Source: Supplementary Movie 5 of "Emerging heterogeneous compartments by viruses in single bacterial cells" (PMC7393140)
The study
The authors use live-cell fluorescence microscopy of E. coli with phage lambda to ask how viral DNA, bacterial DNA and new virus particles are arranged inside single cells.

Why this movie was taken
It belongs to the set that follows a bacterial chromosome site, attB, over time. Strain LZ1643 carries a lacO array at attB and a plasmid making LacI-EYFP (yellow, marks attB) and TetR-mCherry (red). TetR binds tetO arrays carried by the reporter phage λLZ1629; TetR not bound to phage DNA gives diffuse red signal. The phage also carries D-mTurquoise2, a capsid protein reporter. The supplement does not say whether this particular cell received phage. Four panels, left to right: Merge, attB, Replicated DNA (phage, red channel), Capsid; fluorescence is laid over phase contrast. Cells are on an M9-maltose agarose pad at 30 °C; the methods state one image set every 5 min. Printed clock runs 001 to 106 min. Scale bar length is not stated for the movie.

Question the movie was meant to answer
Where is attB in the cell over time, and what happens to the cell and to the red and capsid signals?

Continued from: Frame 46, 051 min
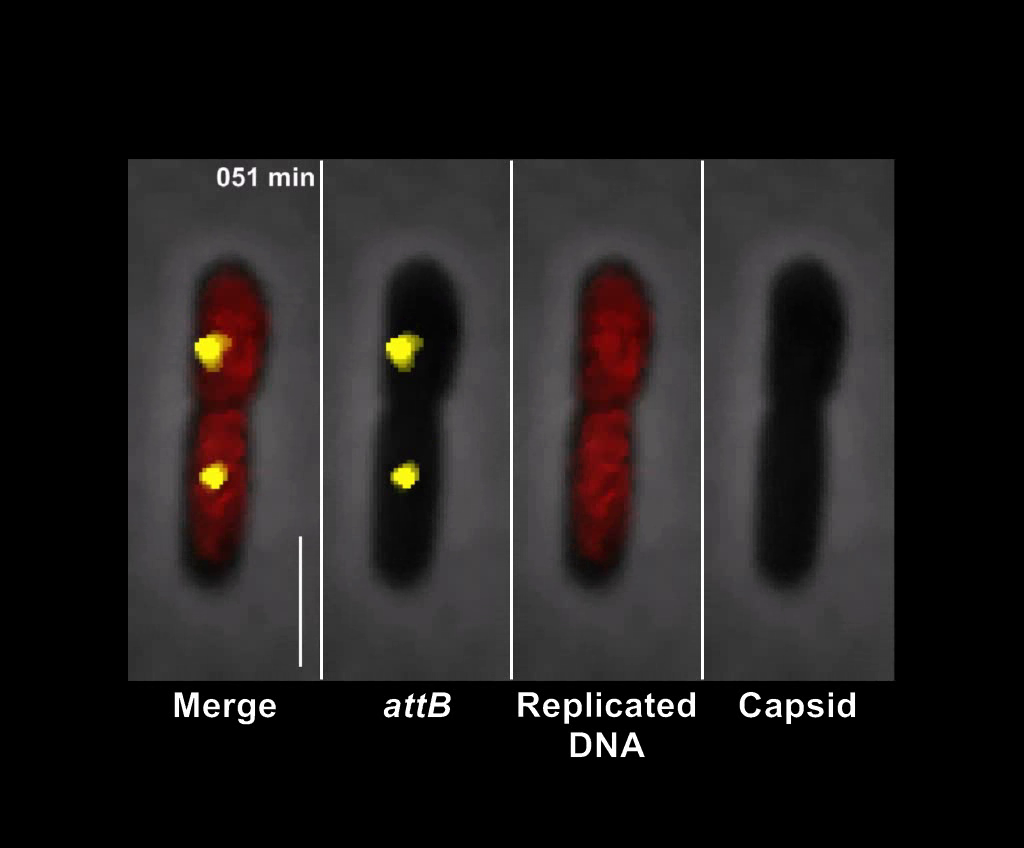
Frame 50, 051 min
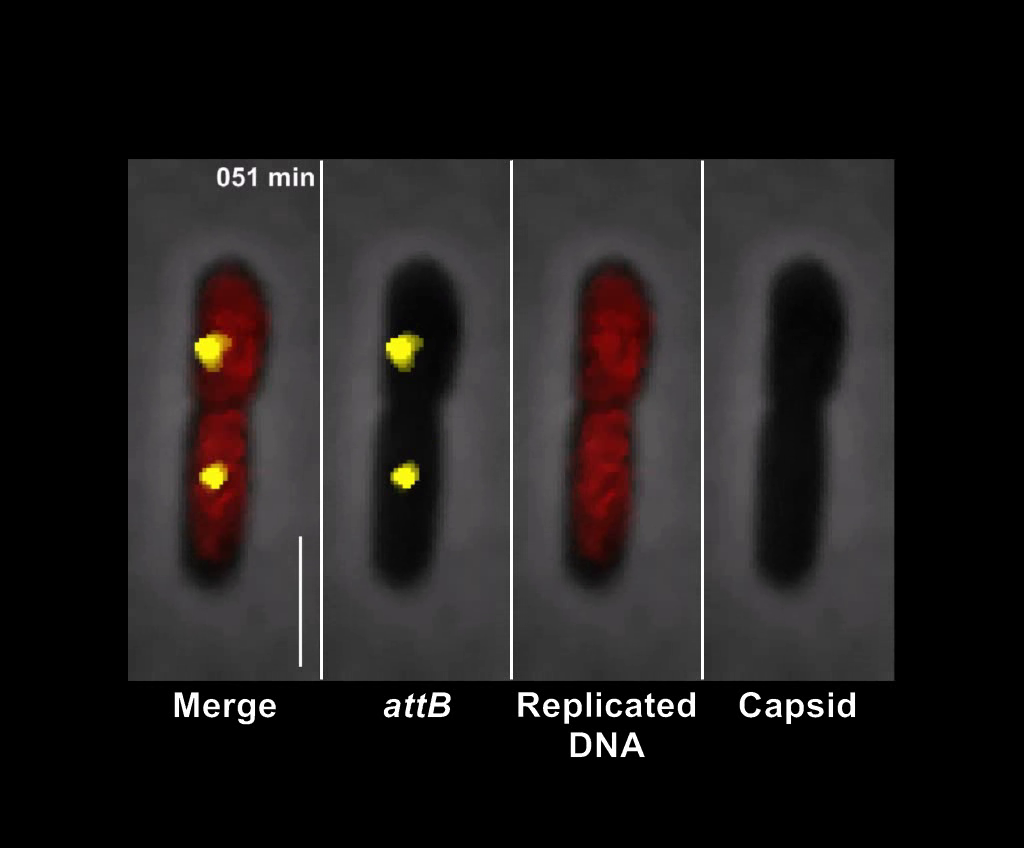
The cell shows no change because the clock still reads 051 min. This is the same time point held on screen, so it says nothing about how fast the septum is closing or whether attB is moving.

The held image does refine two points about the division. The constriction lies slightly off-centre, giving the bulged future daughter about 45% of the length. That daughter is also wider, so the two volumes may be closer to equal than the lengths suggest. Both attB copies lie about a tenth of a daughter's length or a little more from their daughter's middle, on the division-site side. The sisters are therefore safely partitioned but not exactly centred, which could reflect the locus's place within each nucleoid or its random motion.

TetR-mCherry is similarly bright on both sides of the constriction with no compact focus, and capsid signal is absent, so neither future daughter shows detectable phage replication.

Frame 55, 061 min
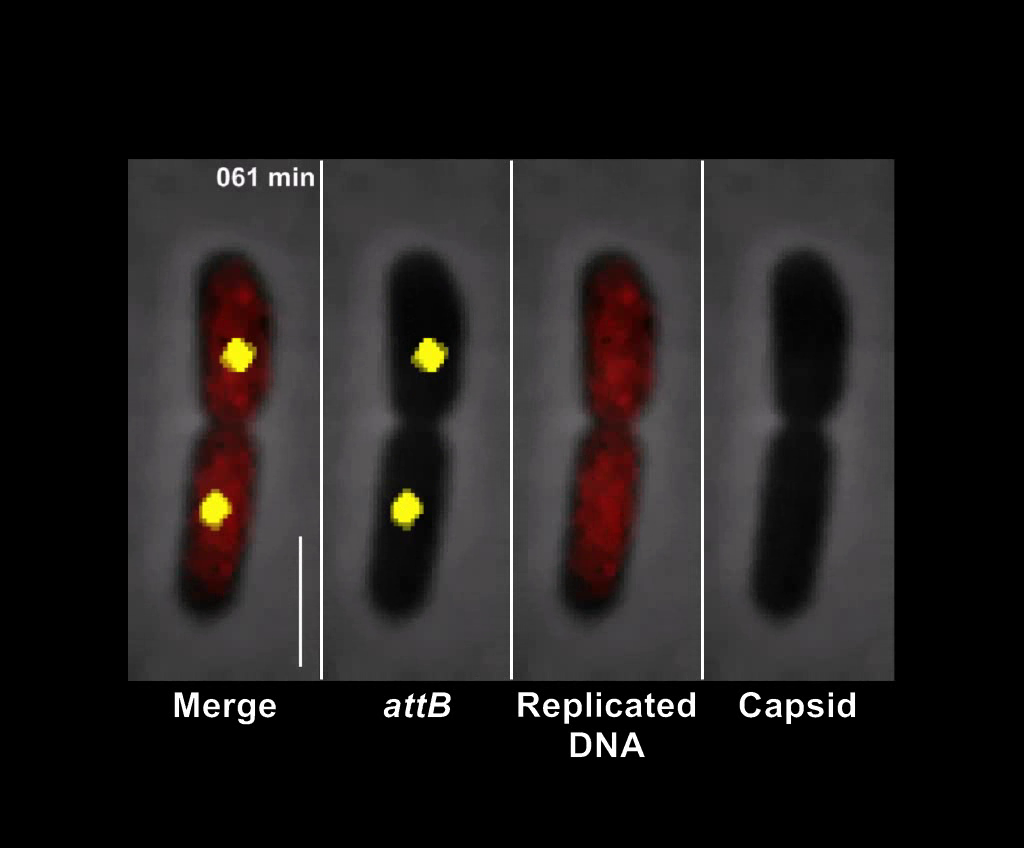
The cell is close to finishing division, and each prospective daughter has its own attB copy. The constriction cuts deeper on both sides, leaving a waist just under half the greatest width by 61 min, probably as septal wall synthesis and envelope invagination continue. The daughters also angle slightly more at the waist, but faint TetR-mCherry still spans it, so cytoplasmic separation is not established. The pair lengthens by about another tenth, at a steady pace, so growth continues during division.

The attB spacing barely changes by 56 min, as both loci shift the same way, then widens by about a fifth by 61 min as both copies move away from the septum, the bulged-half one more. Both now lie nearer their daughter's middle than at 56 min, probably through locus motion within separated nucleoids. The bulged-half focus roughly doubles in size with a shoulder at 56 min, then becomes compact but stays bright, and the other focus enlarges by 61 min. Copied but still paired sisters would look like this, as would changes in depth or LacI-EYFP occupancy.

TetR-mCherry is dimmer and speckled in both daughters at 61 min. The specks are weak and new, and there is no capsid signal, so phage replication remains unsupported.

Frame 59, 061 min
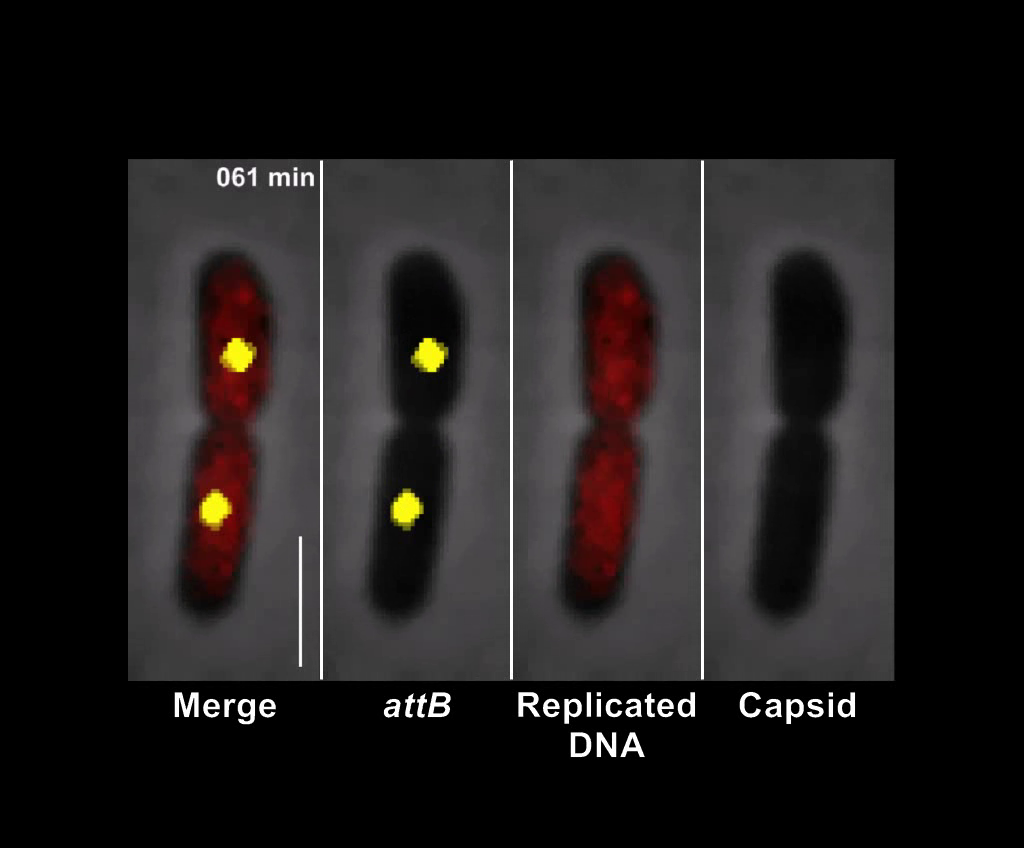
The dividing pair shows no change because the clock still reads 061 min. This is the same time point held on screen, so it adds nothing about the rate of septum closure, attB movement or infection.

The held image does show where TetR-mCherry sits relative to the host locus. In the bulged daughter, two small specks lie near the outer pole and near the septum, both away from attB, while a broader, slightly brighter patch partly overlaps the attB focus. The other daughter is also brightest through its middle, around its own attB copy. Similar central brightness in both daughters is more easily explained by unbound or weakly DNA-associated TetR over the thickest part of each cell than by phage DNA gathering beside attB. The specks would have to persist and brighten to suggest TetR bound to replicated tetO arrays. Capsid signal is absent from both daughters.

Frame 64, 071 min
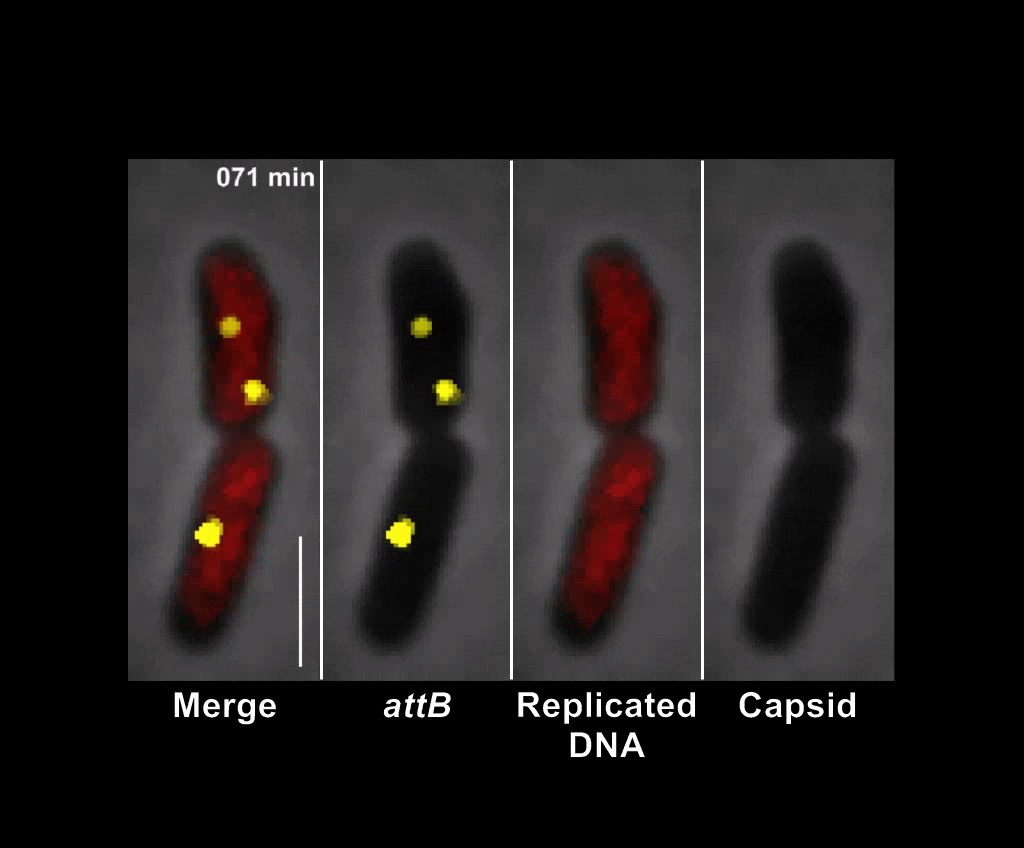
The bulged daughter now has two separate attB copies, so its chromosome has probably been copied through this site and the sisters are parting while division finishes. Its single strong focus becomes two smaller, dimmer ones by 66 min, as expected if LacI-EYFP is shared between two arrays; together they show only about half the earlier signal, so depth or lower occupancy probably contributes. By 71 min they lie at least half as far apart again along the cell, far more than growth explains, with one near the daughter's middle and the other toward the septum. This fits the large, shouldered focus seen earlier in this daughter having held copied but paired sisters. The other daughter keeps one bright focus with a slight shoulder, possibly unresolved sisters.

The pair lengthens by roughly a tenth and bends more at the deepening waist, where little TetR-mCherry remains. The bulged daughter's specks have gone, but the other daughter shows broad patches near the septum at both 66 and 71 min. That could be early phage replication or uneven protein; capsid signal is absent.

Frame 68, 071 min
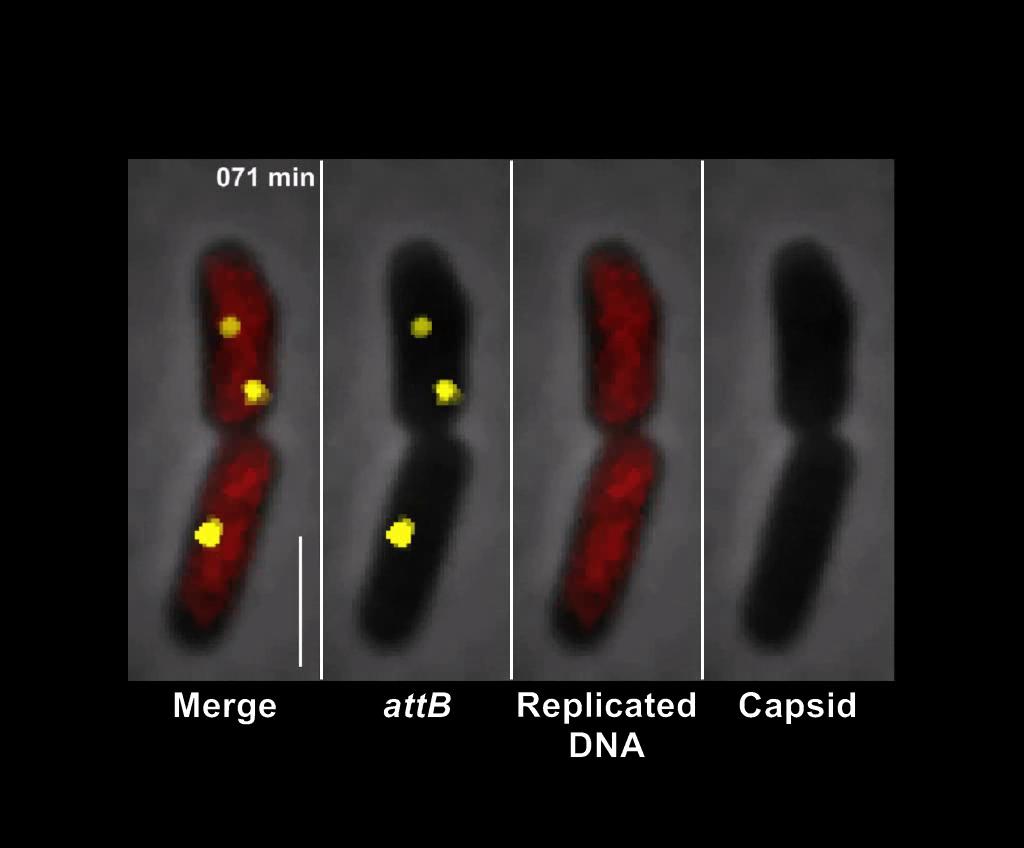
The dividing pair shows no change because the clock still reads 071 min. This is the same time point held on screen, so it adds nothing about septum closure, attB movement or infection.

The held image does show that the bulged daughter's attB sisters are unequal. The one near the daughter's middle is dim, while the one about a quarter of its length from the septum is brighter and has a shoulder. Sister arrays should carry the same number of lacO sites, so LacI-EYFP occupancy or depth in the cell probably differs; a further unresolved copy in the brighter focus is possible but unproven.

In the other daughter, the brightest TetR-mCherry patch lies between attB and the septum, separate from the attB focus, and the outer pole has little signal. The patch is still broad, so it could be uneven protein or early binding to phage DNA. Capsid signal is absent from both daughters.

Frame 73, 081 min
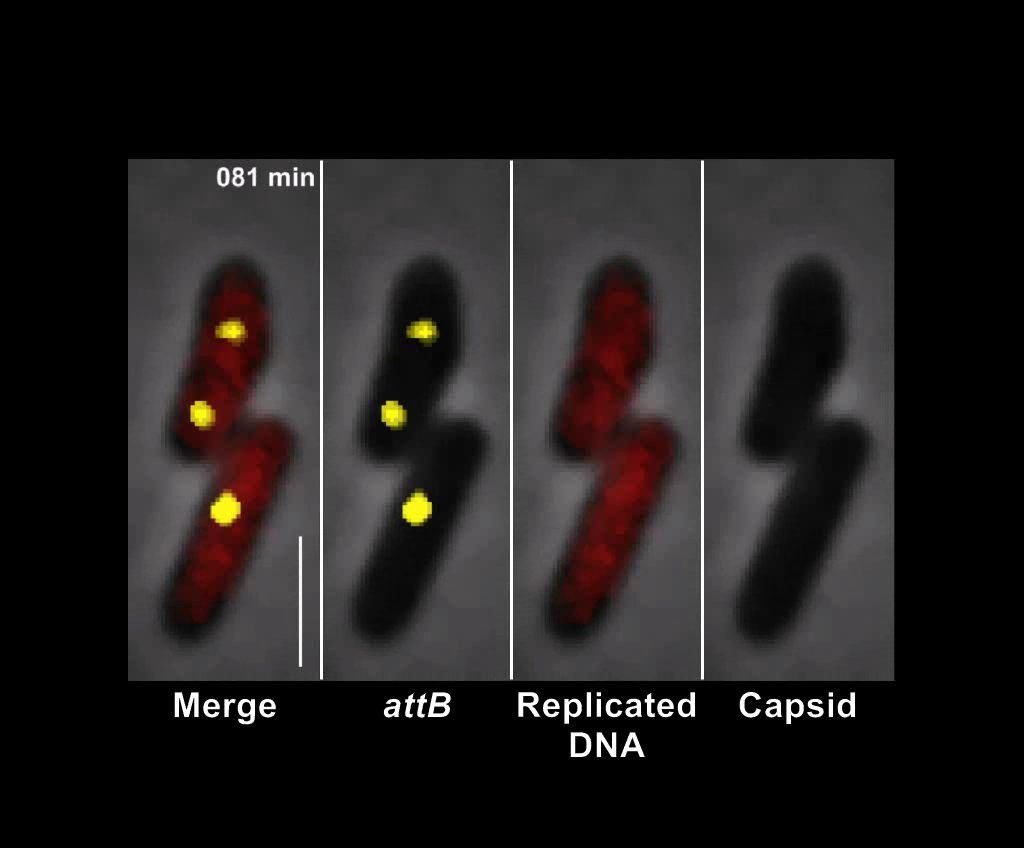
The daughters have now separated as individual cells: their new poles hinge further at 76 min and slide past each other by 81 min, overlapping side by side. A continuous septum could not permit this, so the shared wall has probably been split by septal hydrolases, with continued growth pushing the freed ends sideways.

In the bulged daughter, the attB sisters stay about as far apart through 76 min, then separate by roughly a third more by 81 min, while the cell lengthens by only a few percent over the interval. Segregation for its next division is therefore under way. Their brightness reverses at 76 min and is similar at 81 min, favouring changing depth or LacI-EYFP occupancy over the extra copy I suggested in the brighter focus. The other daughter keeps one large focus, possibly unresolved sisters.

TetR-mCherry is slightly stronger in that daughter by 81 min, especially toward its new pole, but remains broad. With no capsid signal, both cells grow without evidence of lytic development; silent infection remains possible.

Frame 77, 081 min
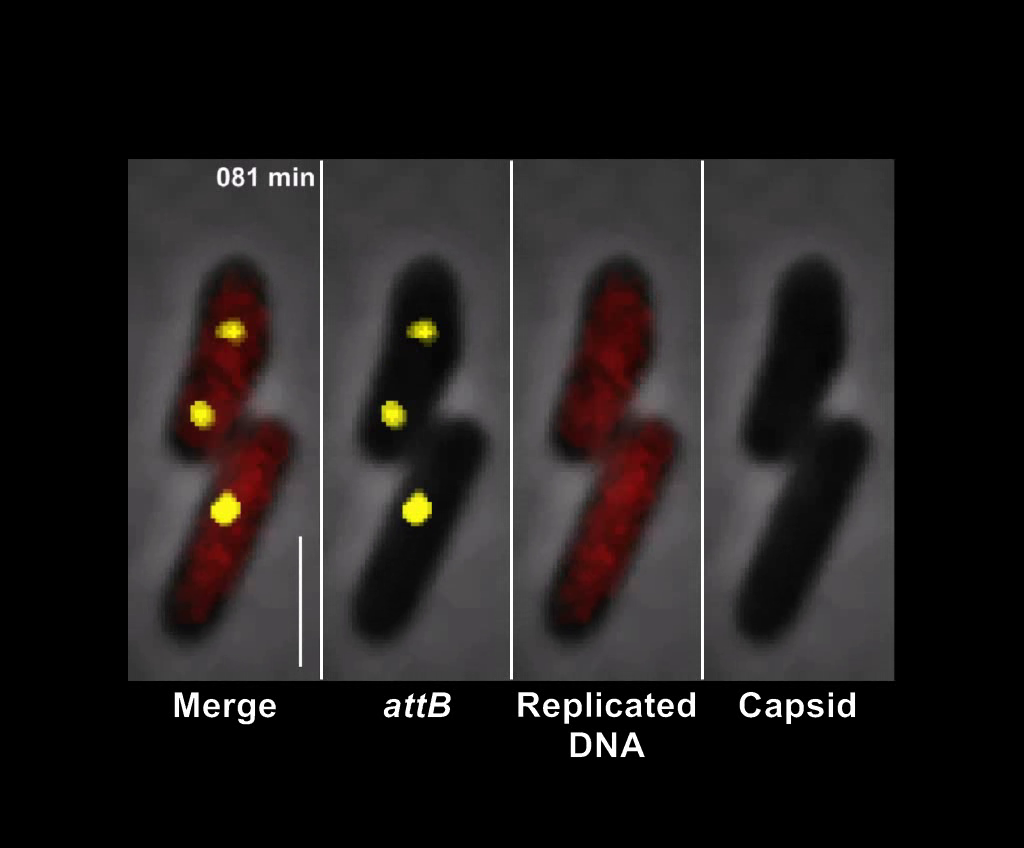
The two daughters show no change because the clock still reads 081 min. This is the same time point held on screen, so it adds nothing about growth, attB segregation or infection.

The held image does show a thin, oblique dip in TetR-mCherry across the bulged daughter, between its two attB sisters. If some TetR binds chromosomal DNA weakly, as I suggested earlier, the dip could be a gap between parting nucleoids. It could also be uneven protein where the cell bends and its bulge ends. An early septum is less likely because the phase outline shows no matching pinch on both sides, and a dip seen at one time point is weak evidence for any of these.

In the other daughter, the brightest TetR-mCherry patch lies beside the single large attB focus, toward the new pole, but remains broad. Capsid signal is absent from both daughters, so phage replication is still unsupported.

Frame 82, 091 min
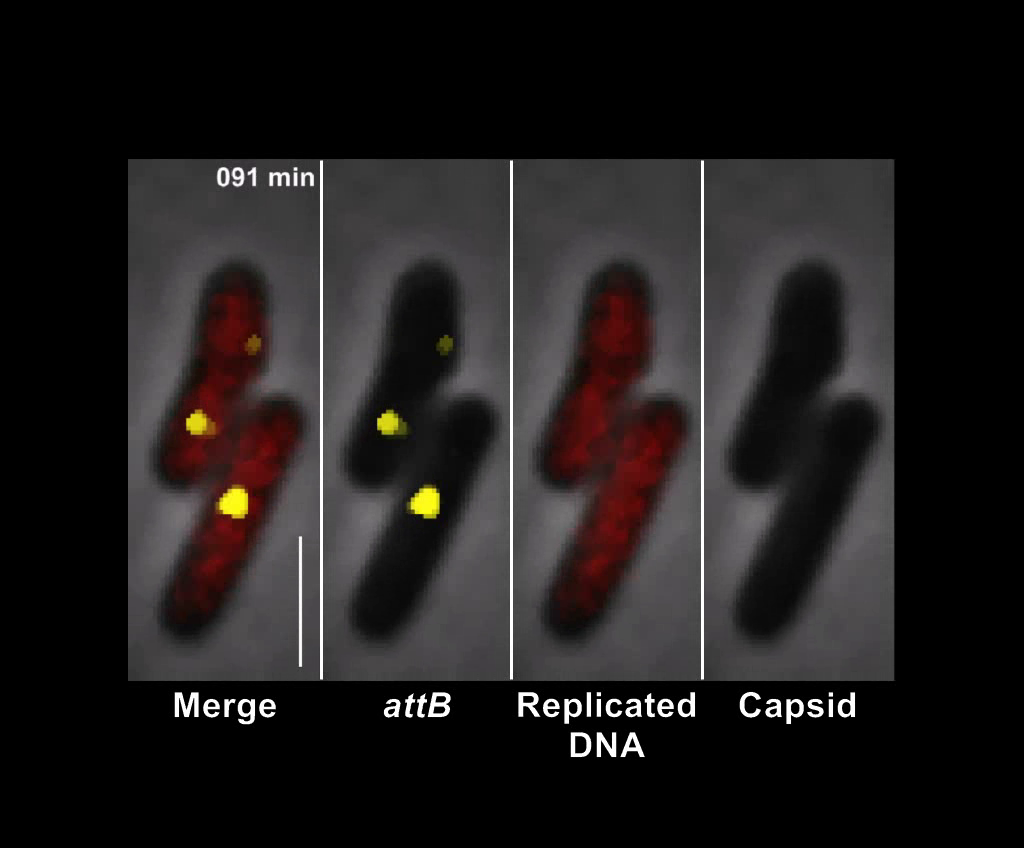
The two daughters keep growing as separate cells, each by about a tenth, and the overlap of their new poles roughly doubles. In the bulged daughter, the attB sisters stop separating along the cell. Their spacing along it barely changes, while the outer copy moves from mid-width to the flank opposite its sister by 86 min and stays there. Segregation has probably given way to motion across the nucleoid.

That copy dims sharply by 91 min and its sister dims slightly, while attB in the other daughter stays bright. General bleaching is therefore an unlikely cause; depth or LacI-EYFP occupancy fits better. The other daughter still keeps its attB near midcell in one large focus, with a faint satellite at 86 min that becomes a shoulder, so sisters may be present but unresolved.

TetR-mCherry remains low between the bulged daughter's attB copies, modestly favouring a nucleoid gap, though the bend there could contribute. The other daughter's patch beside attB fades by 91 min, arguing against accumulating phage DNA. Capsid signal is absent.

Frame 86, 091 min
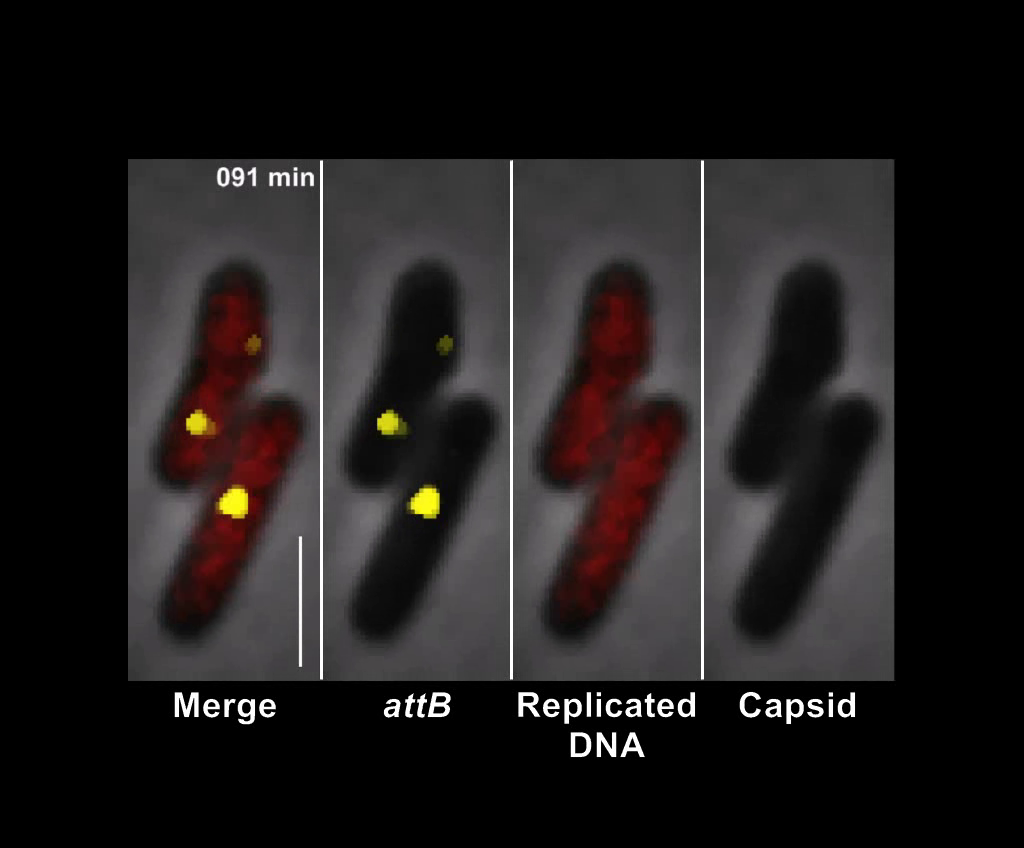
The two daughters show no change because the clock still reads 091 min. This is the same time point held on screen, so it adds nothing about growth, attB motion or infection.

The held image does show that the daughters are out of step at attB. The bulged daughter is the shorter of the two by about an eighth, yet it holds two separated copies, roughly 0.3 and 0.7 along its length. The longer daughter has one large, bright focus just on the new-pole side of midcell. The bulged daughter is wider, and the two cover nearly equal areas, so its volume is probably no smaller. The longer daughter may have copied attB later, or its sisters may be staying paired for longer; the focus's size and brightness fit paired arrays but could also reflect more bound LacI-EYFP.

TetR-mCherry is patchy throughout the longer daughter, without a dominant focus at attB, and capsid signal is absent from both cells. Phage replication remains unsupported.

